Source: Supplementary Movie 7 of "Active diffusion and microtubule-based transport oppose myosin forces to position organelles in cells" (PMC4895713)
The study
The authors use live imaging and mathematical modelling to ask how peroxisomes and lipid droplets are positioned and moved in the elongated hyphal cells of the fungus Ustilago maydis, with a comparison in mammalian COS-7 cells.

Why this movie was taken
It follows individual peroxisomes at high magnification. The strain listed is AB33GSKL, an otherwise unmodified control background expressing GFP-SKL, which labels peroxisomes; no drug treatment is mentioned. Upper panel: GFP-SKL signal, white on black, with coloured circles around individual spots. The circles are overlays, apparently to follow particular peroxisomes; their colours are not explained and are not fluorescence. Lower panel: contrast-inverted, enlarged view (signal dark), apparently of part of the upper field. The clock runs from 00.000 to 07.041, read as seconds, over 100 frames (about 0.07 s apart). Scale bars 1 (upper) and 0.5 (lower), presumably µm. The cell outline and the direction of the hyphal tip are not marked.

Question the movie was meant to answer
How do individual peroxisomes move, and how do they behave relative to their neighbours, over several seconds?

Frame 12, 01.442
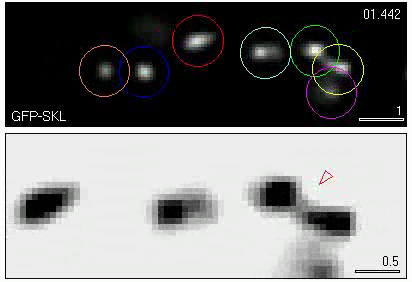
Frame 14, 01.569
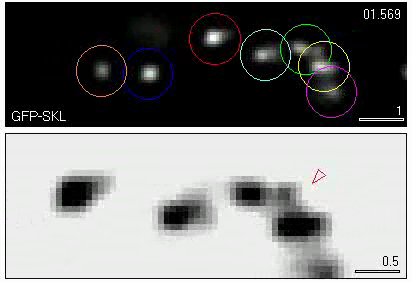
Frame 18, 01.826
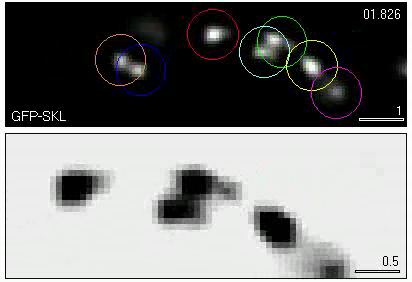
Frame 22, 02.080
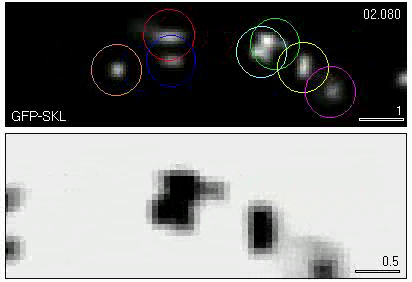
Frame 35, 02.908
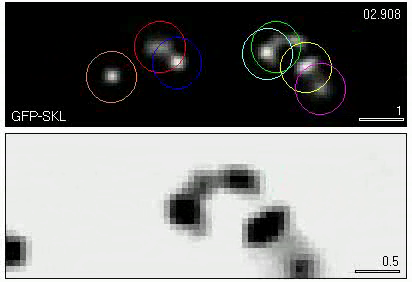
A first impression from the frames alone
Neighbours repeatedly shift opposite to a passing peroxisome. Seen: the compact pair slips back about 0.25 µm as the runner approaches (1.06 s). One pair member runs opposite to the reversed runner (2.08 s). Bead and former partner move back as it passes (4.56-4.94 s), the bead moves opposite to it (5.8-5.96 s), and the small body does so as it leaves (6.28-6.47 s). The dim uncircled peroxisome also seems to shift slightly opposite before relaxing. Not every neighbour does this: some stay put, and the lower body at 4.37 s and small body after 6.6 s move the runner's way. Inference: simple drag in open fluid would carry neighbours along. Opposite shifts could mean backflow in the narrow tube, recoil of a microtubule or tether, or unseen endosomes moving the other way. This would be a mechanical form of stirring beyond random agitation.

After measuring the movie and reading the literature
Neighbours counter-move here; cause untested
In this one fungal cell, 9 of 24 neighbour-by-run shifts were clearly against a fast-moving peroxisome and none clearly with it over a whole run, but 8 of the 9 involve peroxisomes that are linked or too far away or rest on one connected group plus single cases, a larger movie shows no consistent response, and the cause cannot be tested here.

What cannot be tested comes first. Neither microtubules nor endosomes are labelled in this movie and there are no inert particles, so it cannot say why neighbours move. I did not measure the drug-treated cells of Movie 4.

What is seen: one runner makes four runs past six circled neighbours. Of 24 neighbour-by-run cases, 9 shift at least 0.25 µm against the runner, none that far with it, and 15 shift less. Two of the 9 are several micrometres from the runner. Seven of the 9 come from green, yellow and cyan. Green and yellow are bridged and co-move (r=0.75), so the independent cases are few. Close to the runner (under 1.2 µm) the mean neighbour velocity is about -0.5 µm/s along the run, fading to zero beyond 2 µm. The first reader's signs are therefore largely right for the circled bodies; the uncircled ones were not tracked.

Does the runner cause it? Evidence is mixed. Against a causal link, green slid 0.80 µm and yellow 0.56 µm with the runner nearly still, cyan first moved with the runner, and magenta correlates positively with it (+0.40). For a link, large moves of green, yellow and cyan are more common when the runner moves (green 47/60 windows against 4/18), and several bodies reverse at about the time the runner does. Identities are uncertain where blobs merge.

Other movies do not settle it. In Movie 1, 45-56 crossings show no shift beyond chance in three of four windows; at ±8 frames there is a small opposite shift, -0.067 µm against a null of -0.018±0.025. In Movie 2, 5 of 6 crossings are opposite but only 3 of 6 exceed the neighbour's usual wandering. So average shifts as large as the main movie's are not the rule in the two hyphae of Movie 1, but a weak tendency remains possible.

My best guess is independent two-way motor traffic plus linked neighbours (about 55%). The paper shows that random peroxisome motion needs microtubules and endosome motility, and it cites this movie for transient connections. A shared microtubule or tether recoiling is the main rival (about 25%): at f59-67 green, yellow and cyan shift left nearly together and stop with the runner. Bulk backflow is unlikely, by inference. The nearest opened paper (PMC5176036) already proposes endosome 'turbulences'; only the opposite sign would be new, from one cell. Of the source figures I opened only Fig. 4.

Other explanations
1. Recoil or sliding of a shared microtubule, or a tether (about 25%). For: near-lockstep shift at f59-67, ending within 1-2 frames of the runner's stop; direction reversal with the runner in run D; Movie 2 leans the same way. Against: cyan first went with the runner in f51-59; run D shifts are unequal (+1.71, +0.60, +0.33); green and yellow slid left while the runner was nearly still; the paper saw co-motility with bending microtubules in only 1.71%. Untested here.
2. Identity or localisation errors at crossings (about 15% as main cause). For: a bounce read as a crossing makes opposite motion; red and green are one blob at f59-60, and merges make identities doubtful at f78-88; blue's track jumps about 0.6 µm at f21-22 and f47-48 where circles overlap. Against: height and shape continuity at f22; green moves left before the merger.
3. Hydrodynamic backflow (under 5%). For: opposite sign falling with distance. Against, by inference rather than a flow calculation: a small body in a 2-µm tube should not move neighbours 0.5-1 µm at 1-3 µm/s; equally near neighbours hardly move. Inert particles would be the test.
4. Stage drift (negligible): orange and magenta move at most about 0.3 µm in each run window.

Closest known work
Nearest opened: PMC5176036 (review, passages read): rapid two-way endosome motility drives active diffusion and likely causes 'turbulences' in crowded cytoplasm. Same idea of indirect stirring; left as new is only the sign (neighbours moving against a passing peroxisome), seen in one cell.
PMC4895713 (source, read in part): same movie; random motion attributed to endosome traffic; no neighbour-versus-runner analysis found in the parts read.
PMC13680970 (passages read): indirect effects between organelles in plant cells, including hydrodynamic flow; peroxisome Boosters mostly had no effect on others. Differs: actin/myosin and population speeds.
PMC13015778 (search abstract only): cargo co-migrating with moving microtubules.
PMC5688094 (search abstract only): diffusion and advection in fly oocytes.

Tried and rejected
A first circle tracker lost cyan and orange; a dense path search gave no output; candidate linking worked. Circular-shift p-values were not taken as final because neighbours are correlated. A first Movie 1 test with loosely defined runners gave -0.024±0.015 µm (±3; 62% opposite; shifts over 0.15 µm 13% opposite vs 4% same) and -0.017±0.022 (±6; 16% vs 16%); it was repeated with run segments and a time-shift null. The -0.10 µm control in a check was added to displacements, not images, so it does not test tracking errors. Movie 1 neighbour-neighbour velocity correlation: 0.049±0.014 at 0.6-1.2 µm, about 0 at other separations; the small positive value could reflect local co-motion. Not done: inhibitor panels of Movie 4, uncircled bodies, flow calculation.

